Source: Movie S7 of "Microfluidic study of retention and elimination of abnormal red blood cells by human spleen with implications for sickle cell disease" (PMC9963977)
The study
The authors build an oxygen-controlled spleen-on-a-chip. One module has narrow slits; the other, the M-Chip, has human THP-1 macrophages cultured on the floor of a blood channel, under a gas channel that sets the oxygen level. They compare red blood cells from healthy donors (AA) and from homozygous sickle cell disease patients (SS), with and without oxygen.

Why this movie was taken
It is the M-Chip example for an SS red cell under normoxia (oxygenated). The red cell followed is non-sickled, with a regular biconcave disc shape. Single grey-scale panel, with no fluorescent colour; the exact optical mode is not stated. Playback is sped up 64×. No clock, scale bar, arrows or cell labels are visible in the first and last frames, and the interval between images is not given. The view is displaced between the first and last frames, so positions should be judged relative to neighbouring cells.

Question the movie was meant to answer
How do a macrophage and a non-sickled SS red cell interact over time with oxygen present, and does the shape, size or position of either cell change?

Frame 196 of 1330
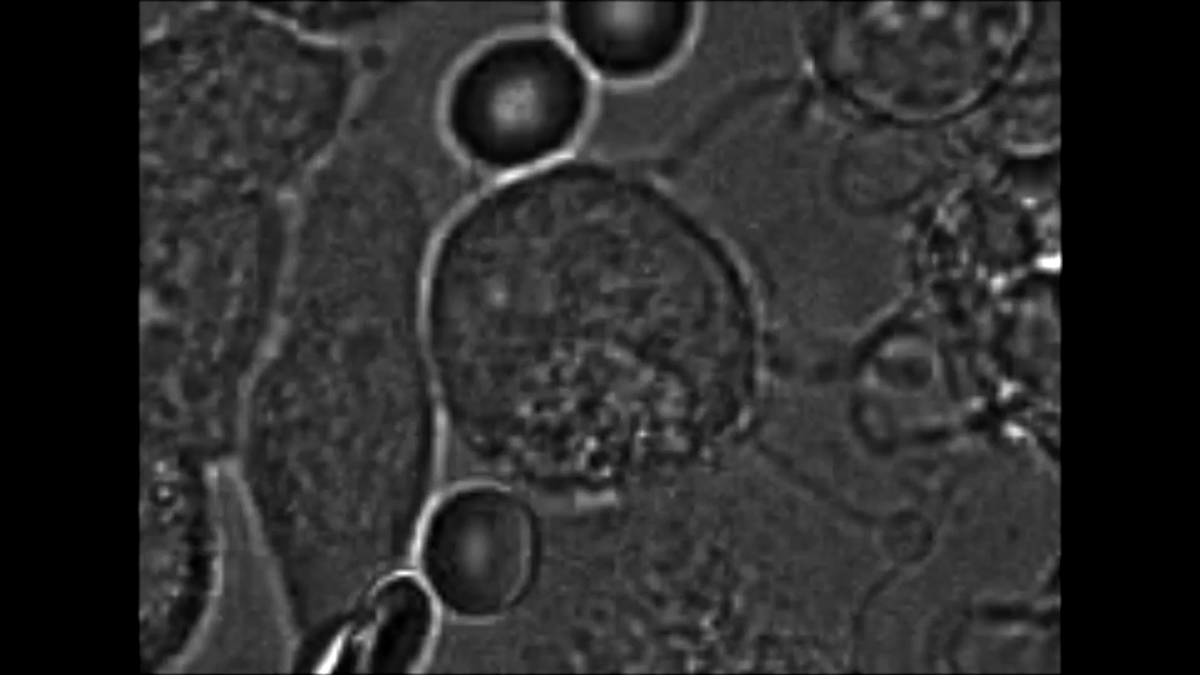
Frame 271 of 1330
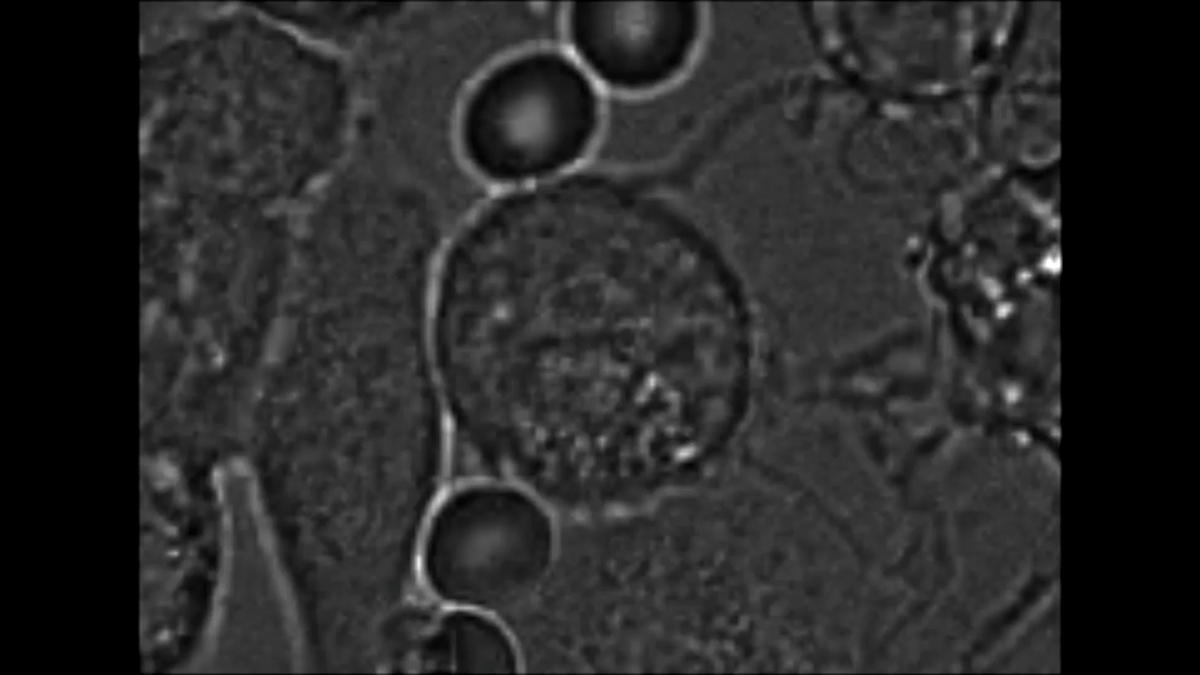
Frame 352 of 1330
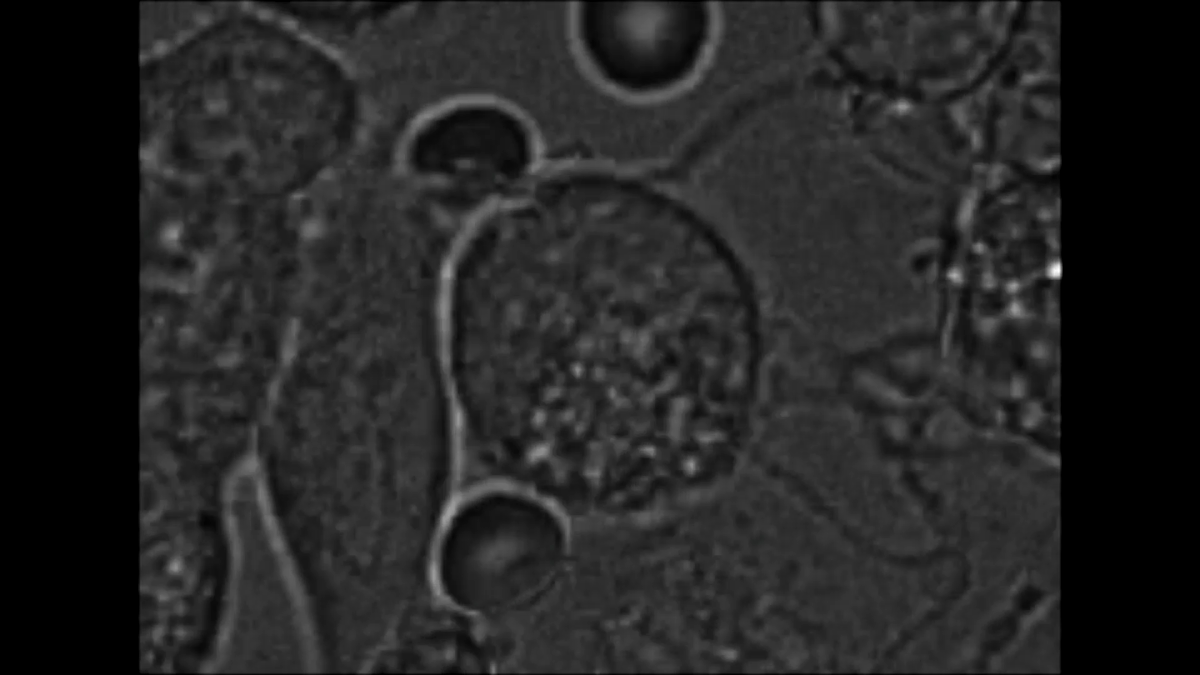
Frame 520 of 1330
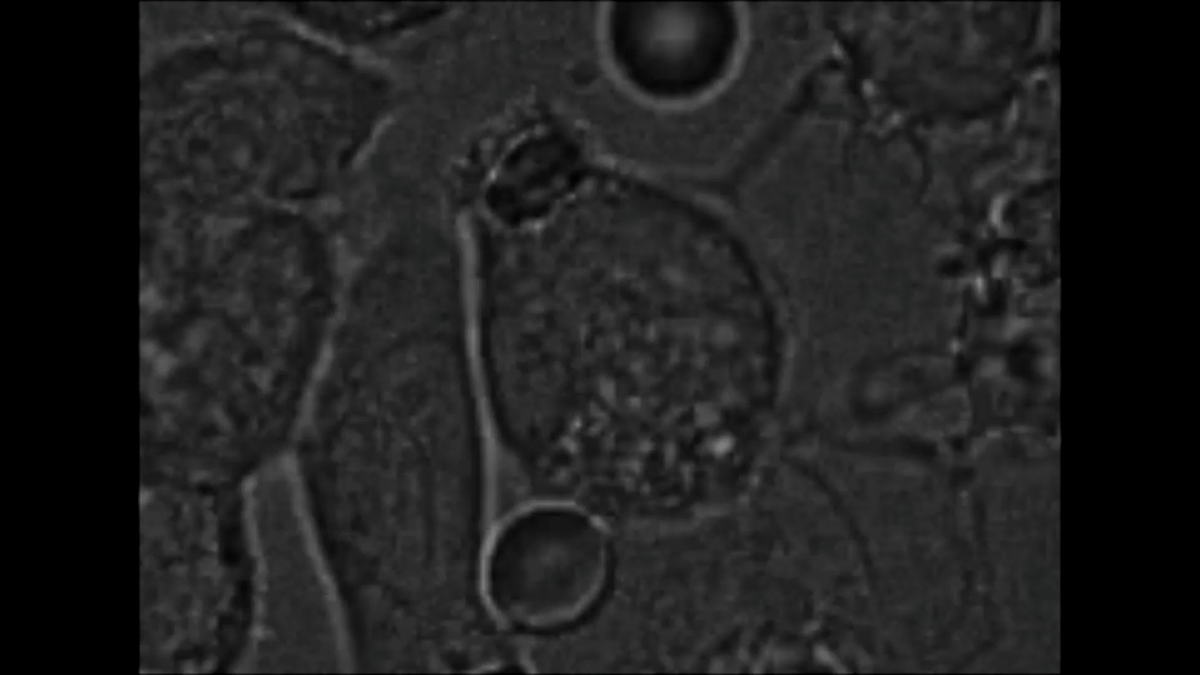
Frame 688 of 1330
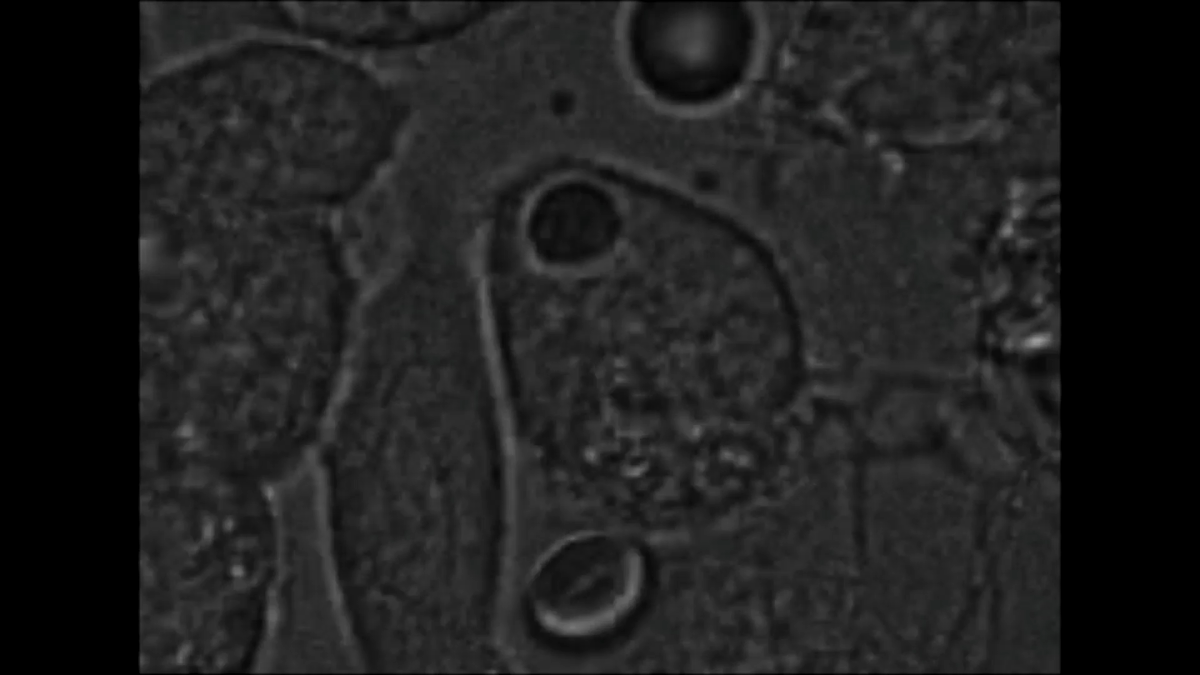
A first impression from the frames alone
Outer sphere shrinks while dark lobes grow on the gripped side, as if cell contents were squeezed through a neck. At 380 the free part is a small dark sphere with a pale tail. By 456–494 the tail holds several dark lobes while the sphere is smaller, and by 520 they merge into one body. This looks like haemoglobin moving through a constriction while connected, a route between whole-cell engulfment and nibbling. Complete uptake and bite-off could therefore share this intermediate. The lobes and shrinkage are seen; haemoglobin flow is inferred because nothing is labelled.

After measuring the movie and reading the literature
Macrophage squeezes red cell inward through a neck
In a few filmed red cells from sickle-cell patients, the part still outside a macrophage shrinks as a connected part inside grows, and in the one cell where this could be measured well the two changes balance, which suggests squeezing through a neck rather than bursting.

What was not shown comes first. Haemoglobin was never measured, nothing marks the macrophage's contractile machinery, and the expected balance between the two halves of the red cell held in only 1 of the 2 cells where both halves could be outlined.

The picture that the first reader described is real. In Movie S7 a smooth dark ball with a pale tail (frames 370-400) gains dark lobes on the gripped side from about 424-448, shows two bodies with a cleft at 460-508, and becomes one body by about 520-544. The distal dark area falls from 4866 to 2098 px2 between 397 and 493 while nearby dark area rises from 640 to 2485. Their sum dips by about 20% and recovers, probably because ruffles cover the cell, and no neck is resolved. The ball before and the phagosome after are equally wide, about 90 px. S7 alone therefore cannot separate squeezing from folding.

Movie S8 is the clear case. A visible neck joins a round outer lobe to a growing inner one. Over frames 336-546 the outer volume falls from 1085 to 272 and the inner rises from 817 to 1715 thousand cubic pixels, with a sum steady to 3.9%. The link is lost from view by about 460, and a small remnant is still outside at the end. S10 shows two connected lobes, but its summed volume falls from about 760 to 604, and its later phagosome measures 550 to 869. That neither shows nor excludes loss. S9 rounds up and stalls; heated, already round cells in S12 have no lobes, and their scatter (6.8%, with an 11% step) means small leaks would be missed.

The best explanation is a closing cup squeezing a connected, floppy cell through its mouth: likely for S8, probable for S10 and S7. Haemoglobin flow and actin-myosin force are inferred.

The authors say that the cell is 'pricked and burst into a spherocyte'. Fig. 4A,B picture the lobes without comment; Fig. 5 and Fig. S2 do not measure them. My S8 data argue against large loss after rounding in one cell. They do not test the earlier step.

The process itself is known. Human red cells squeezed through a narrow orifice as hourglasses, sometimes losing their tips, were filmed in mouse macrophages (PMC7948798), and dumbbells and partial eating of soft beads are published (PMC8585483). So the shared route to whole uptake and bite-off is largely in print. What is left is a new setting and one volume balance.

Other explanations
1) Folding or tilting of one cell: about 0.2 for S7, where the cell folds earlier (325-361) and no neck is resolved; about 0.03 for S8, where a waist is visible and volumes exchange 1:1. 
2) Burst with loss of contents (authors' 'pricked and burst into a spherocyte'): about 0.1 at the lobe step. Against: S8 sum constant; S7 phagosome as large as the sphere. For: the S10 sum falls from 762 to 604, though its later phagosome measures 550-869, so the fall is not shown to be a loss. Leakage under about 10-15% is not excluded (S12 scatter). The authors' step is the earlier disc-to-sphere change, which I did not test for leakage; S10 disc-to-sphere diameter ratio 0.65 (172 to 112 px) is near the roughly 0.7 of a textbook disc rounding at constant volume, slightly low, with some contents in the tail. 
3) Ruffles covering the outer sphere: contributes to the S7 and S10 shrinkage; cannot explain S8. 
4) Bite-off: a separated outer remnant is seen in 1 of 3 lobed cells (S8); not in S7 or S10.

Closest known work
Nearest: PMC7948798 (opened). Mouse peritoneal macrophages squeeze opsonised human red cells 'through a narrow orifice, giving rise to intermediary hourglass-shaped hRBCs', which then round up; in Fc-receptor uptake the squeezed tip is often pinched off. Same shape sequence and both outcomes. Different: coated cells, other macrophages, not patient sickle cells, and no lobe volume balance in the passages read. LEFT AS NEW: the same thing in SS red cells with THP-1 cells, and a volume balance in one cell (S8). 
PMC8585483 (opened): cups constrict gel beads into dumbbells, attempted partial eating, popping; cites red cells squeezed into multilobed shapes (Swanson 1999, not opened). Beads cannot pass fluid between lobes. 
PMC3022777 (opened): Dictyostelium severs hourglass yeast at the neck; recounts macrophages pulling a red cell into a string. 
PMC12716991 (opened): target tension decides nibbling or whole uptake; no neck transfer found in the passages. 
PMC4066688 (opened): amoebae; my search terms found nothing.

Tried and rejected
RANSAC ellipse fits on S8 gave no output, replaced by an edge tracer. S8 frames 306 and 326 rejected (inner contour spilled over the neck halo). First S7 disc contours, one S9 disc contour and S7 frame 856 misplaced; S7 disc redone (119-129 px, one side imperfect). My earlier claim that S10 supports reciprocal transfer rested on thresholded areas (outer 4796 at 365, inner 2869); the contour volumes in a check did not bear out a balance, so it was dropped. S10 at 541 (125 px) has an unclear boundary. Grey value was not used as a haemoglobin measure: halos and changing contrast mean darkness is not absorption (S8 outer lobe darkens from 0.70 to about 0.35 of background while the inner stays near 0.68, a check, which may be focus or concentration). Dark granules near the S9 grip were not traced to the red cell.

